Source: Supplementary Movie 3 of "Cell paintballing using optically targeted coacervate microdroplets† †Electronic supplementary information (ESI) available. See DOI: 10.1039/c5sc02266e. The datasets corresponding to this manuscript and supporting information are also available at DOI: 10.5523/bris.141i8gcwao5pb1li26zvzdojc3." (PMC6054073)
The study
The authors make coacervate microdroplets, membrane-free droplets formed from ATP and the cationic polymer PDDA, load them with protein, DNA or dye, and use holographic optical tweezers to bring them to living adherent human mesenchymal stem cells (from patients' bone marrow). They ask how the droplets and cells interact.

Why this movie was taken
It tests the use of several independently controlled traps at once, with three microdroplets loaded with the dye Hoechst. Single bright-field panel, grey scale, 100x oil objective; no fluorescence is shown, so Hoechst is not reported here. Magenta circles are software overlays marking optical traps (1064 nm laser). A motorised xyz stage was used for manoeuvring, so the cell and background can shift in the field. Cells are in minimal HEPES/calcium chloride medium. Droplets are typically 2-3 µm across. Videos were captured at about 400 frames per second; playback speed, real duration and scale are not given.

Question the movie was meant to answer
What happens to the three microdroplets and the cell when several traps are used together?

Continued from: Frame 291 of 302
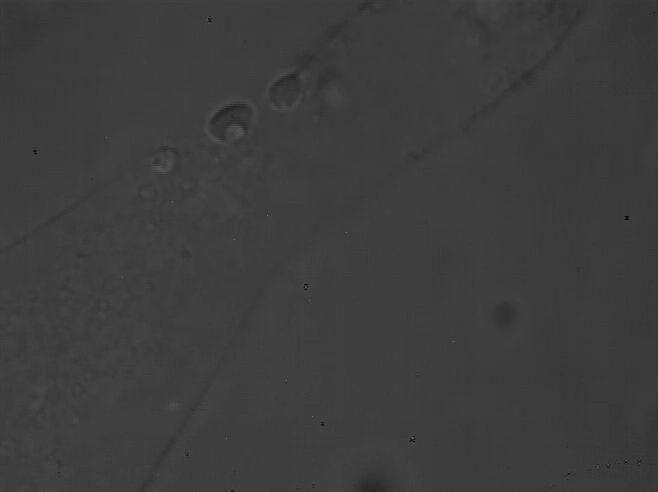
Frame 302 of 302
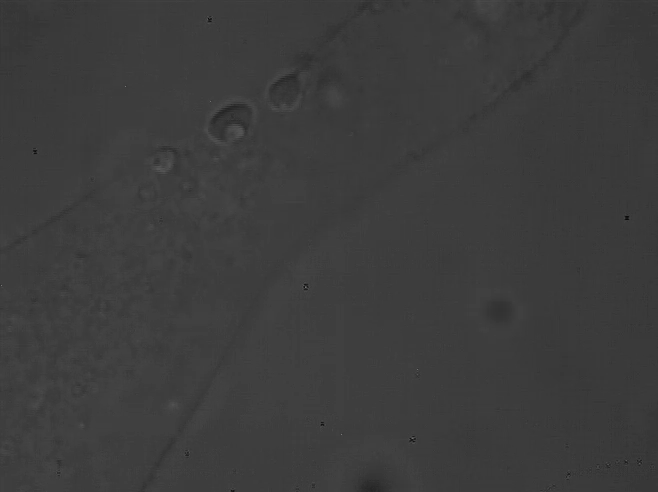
The three droplets end the movie still attached to the mesenchymal stem cell, in nearly the same shapes and at the same spacing. The elongated middle droplet and the angular end droplet persist without clear advance over these few frames, as expected of a liquid whose surface tension nearly balances adhesion, probably PDDA bridging to the sugar coat. The rounded pocket in the middle droplet stays put and has almost stopped growing. It is probably a vacuole, though a cell vesicle seen through the droplet is still possible.

The nearest free body holds, steps toward the cell, then edges partly back, darkening and blurring again as it goes. This wandering suits Brownian motion better than steady flow, and the passengers show none of it.

The traps held three droplets together and moved them in height, the stage brought the cell to them, and the cell carried them off one by one. Independent steering, fusion between droplets and uptake were not shown, and the cell neither blebbed nor retracted; molecular responses would be invisible here.

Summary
ATP/PDDA droplets are membrane-free liquids that lasers can hold and whose open, polymer-bearing surface can stick to a cell. Three trapped droplets began separate from a spread mesenchymal stem cell (frame 1) and moved together in height at frames 23–25. The stage then carried the cell to them (by frame 63). The first droplet began to yield at frame 65 and matched the cell by about frame 71. The second left its trap from frame 91. The third held until frame 105, then slipped and kept pace with the granules from about frame 111. PDDA probably bridged to the negatively charged sugar coat, outcompeting the traps. The trap markers vanished together at frame 130, and no droplet left the cell. Refocusing by frame 152 showed separate, slightly oval droplets. The end one became clearly oval and tapered by frame 177. The middle one kept lengthening slowly, and a rounded bright pocket grew inside it, mostly after frame 253. All three stayed attached to frame 302, while free bodies wandered. The cell rode passively, without blebbing or retraction. Times are frame numbers because the real duration is unknown.

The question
The movie answers partly. Three traps held three droplets at once (frames 1–63) and shifted them in height together (frames 23–25). The moving cell then drew the droplets out in turn (frames 65, 91 and 106), and they stayed with it after the markers vanished (frames 130–302). Simultaneous trapping and lasting association with the cell are therefore clear. Adhesion is the best explanation, but beam distortion by the cell may have helped empty the traps. Independent steering is not shown, because the traps never moved relative to one another. The droplets did not fuse with one another. The authors describe droplets in their companion movies as fusing with the cell membrane; there, one loaded droplet flattens into a thin lens at the margin within a few frames, and one unloaded droplet hollows out on the cell. Here deformation and a pocket are visible, but membrane fusion is not resolved. Uptake was not evident, but a view from above cannot exclude partial wrapping. The cell showed no visible shape response.

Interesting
1. The middle droplet's bright spot, small near its rim at frame 177, more than doubles in area by frame 302, mostly after frame 253, while nearby granules keep nearly the same contrast. It is probably a water-rich vacuole, which coacervates form in other systems when driven out of equilibrium (PMC4756681), and a companion movie shows an attached droplet hollowing in a similar way. A cell vesicle beneath it remains possible. Moderate confidence in the growth, low to moderate in its cause. Confocal stacks with labelled PDDA and a membrane dye would separate these.

2. The two larger droplets become non-circular: by the end they are about 1.3–1.4 times as long as wide, and the end one tapers where it meets the cell margin (frames 153–302). This could be partial wetting, a state seen for PDDA/ATP droplets on liposomes (PMC9354246), or pinning at the margin. Moderate confidence in the deformation, low in its cause. Side-view imaging while varying salt or ATP:PDDA ratio would test it.

3. The first and third droplets slipped before matching the cell (frames 65–71 and 106–111), and the first two sharpened and shifted slightly inward just before they yielded. Grip may strengthen as a droplet settles onto the membrane. A height gap, weakening trap or drag could mimic this; low to moderate confidence. Calibrated-trap pulls after set contact times, with and without enzymatic removal of the sugar coat, would test it.

